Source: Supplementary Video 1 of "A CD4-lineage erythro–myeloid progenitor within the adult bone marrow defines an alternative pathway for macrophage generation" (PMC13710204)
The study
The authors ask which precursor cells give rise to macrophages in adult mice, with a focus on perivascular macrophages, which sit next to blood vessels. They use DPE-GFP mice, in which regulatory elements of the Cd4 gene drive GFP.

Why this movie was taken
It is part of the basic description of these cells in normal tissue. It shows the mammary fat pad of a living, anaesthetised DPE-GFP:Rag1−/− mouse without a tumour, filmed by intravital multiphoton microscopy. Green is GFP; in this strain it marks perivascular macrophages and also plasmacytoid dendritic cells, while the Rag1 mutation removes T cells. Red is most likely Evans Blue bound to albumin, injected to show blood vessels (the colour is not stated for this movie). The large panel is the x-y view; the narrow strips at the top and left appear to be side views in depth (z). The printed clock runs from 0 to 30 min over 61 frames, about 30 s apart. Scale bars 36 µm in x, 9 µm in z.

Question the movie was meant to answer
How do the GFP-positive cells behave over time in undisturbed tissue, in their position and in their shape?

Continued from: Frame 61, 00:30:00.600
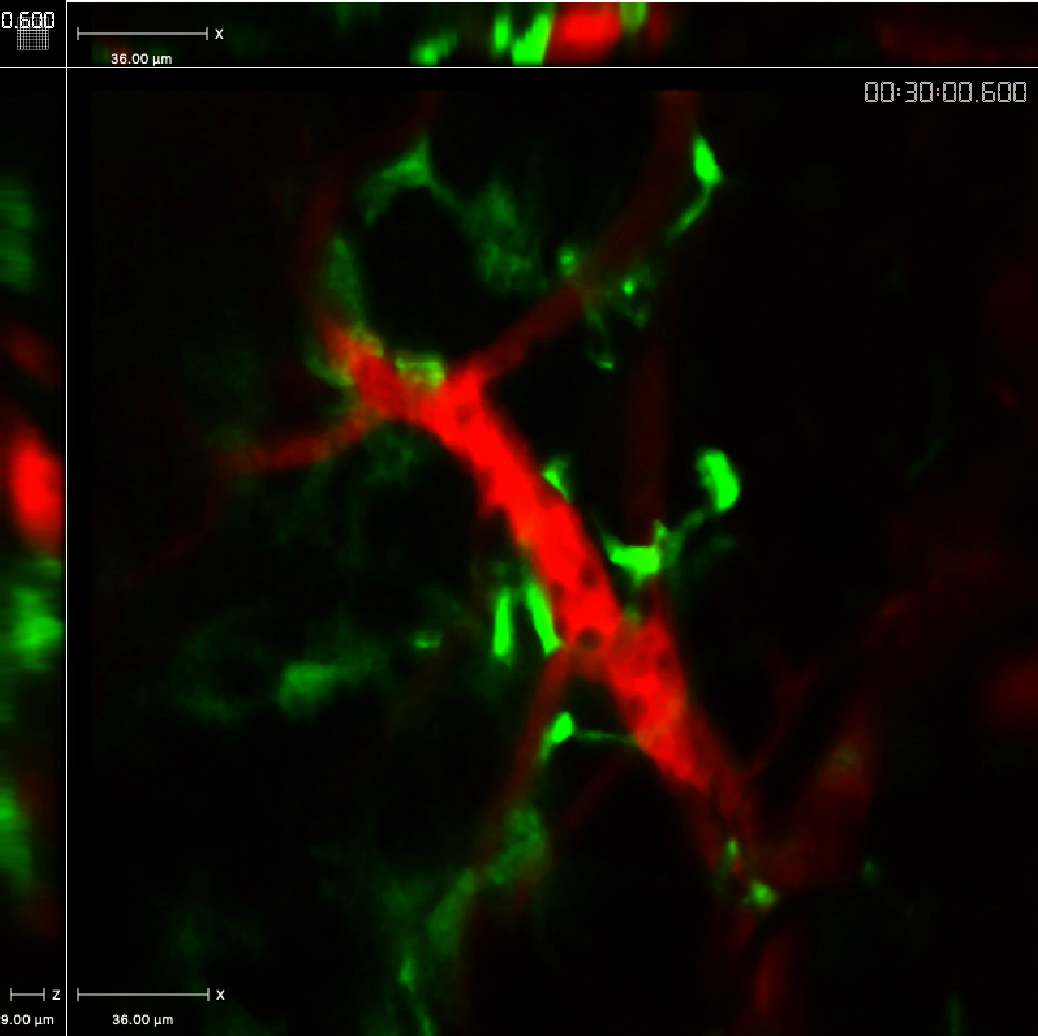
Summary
In this resting fat pad, perivascular macrophages stay anchored along vessels whose blood content changes from minute to minute. From 0 to 30 min, the chain around the adipocyte-like space, the large cell on the trunk and its smaller downstream neighbour keep their stations, and no macrophage body visibly travels along or leaves a vessel. Many outlines change slowly: the hook-shaped cell becomes a ring by 7:00 and only a remnant is left by 27:00, while the large cell resolves into two parallel profiles by 14:00. The depth views show the cells sliding together by about 3–5 µm while the large cell keeps its V shape, so its two profiles are limbs of one cell and a changing slice explains most of these outlines.

The blood is livelier. Plasma tracer in the trunk, probably a venule, falls and recovers within 30 s to a few minutes (0:30–1:00, 4:00–4:30, 9:30–10:00, 29:00–30:00) while GFP stays steady, consistent with varying plasma and cell content. Tracer-excluding blood cells pass or pause, most clearly at the mouth of the lower side branch from about 20:30 to 30:00. No tracer visibly spreads into the tissue, and no macrophage visibly responds.

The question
The movie answers the position part clearly for cells that remain in view: GFP-positive cells are sessile over 30 min, and compact ones keep their places within about 2–3 µm. It answers the shape part only partly. Thin processes change, notably the downstream cell's fibre toward the trunk, which is barely detectable at 14:00, clearer by 22:00 and continuous to the wall at 30:00. It brightens along its whole length on a fixed path as the tissue drifts in depth, which fits a process coming into the slice better than a growing tip. True reshaping therefore cannot be measured; none is demonstrated, and slow remodelling is not excluded. GFP alone cannot separate macrophages from plasmacytoid dendritic cells, and one field cannot exclude slower movement.

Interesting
1. The downstream cell's process reaches the trunk wall, spanning roughly 15–20 µm, and seems to continue over the vessel by 30:00. It could be a stable contact with the vessel or a probing one. Sampling of blood is possible but less expected: in skin, about 80% of the cells that captured blood-borne dextran lacked this GFP reporter (PMC4961461). Confidence in new extension is low. Deeper, faster stacks with labelled endothelium and membrane-labelled macrophages would test this.

2. Tracer-excluding bodies about 6 µm across pause near the large macrophage: one tucked against it at about 13:00–18:30, another at the side-branch mouth a few microns away from about 20:30 to 30:00. Leukocytes may adhere preferentially there, perhaps helped by the macrophage, since macrophages with this reporter guide neutrophil recruitment in infected skin (PMC4961461). Alternatively, slow flow at the fork may hold the second, and the first may be an unlabelled part of the wall or of the macrophage. Confidence is moderate for pausing and low for macrophage involvement. Labelled leukocytes, faster imaging, adhesion blockade and macrophage depletion would separate these.

3. Plasma filling varies between branches: the vessel outside the chain surges at 15:30 and dims by 16:00, the right-hand branch rises at 16:30, and the lower side branch fills at 23:00–24:00. This suggests intermittent local perfusion; confidence is moderate there, lower for thin capillaries sensitive to focus. Line scans with labelled red cells, while monitoring anaesthesia and blood pressure, could test whether local vessel tone or systemic changes drive it.

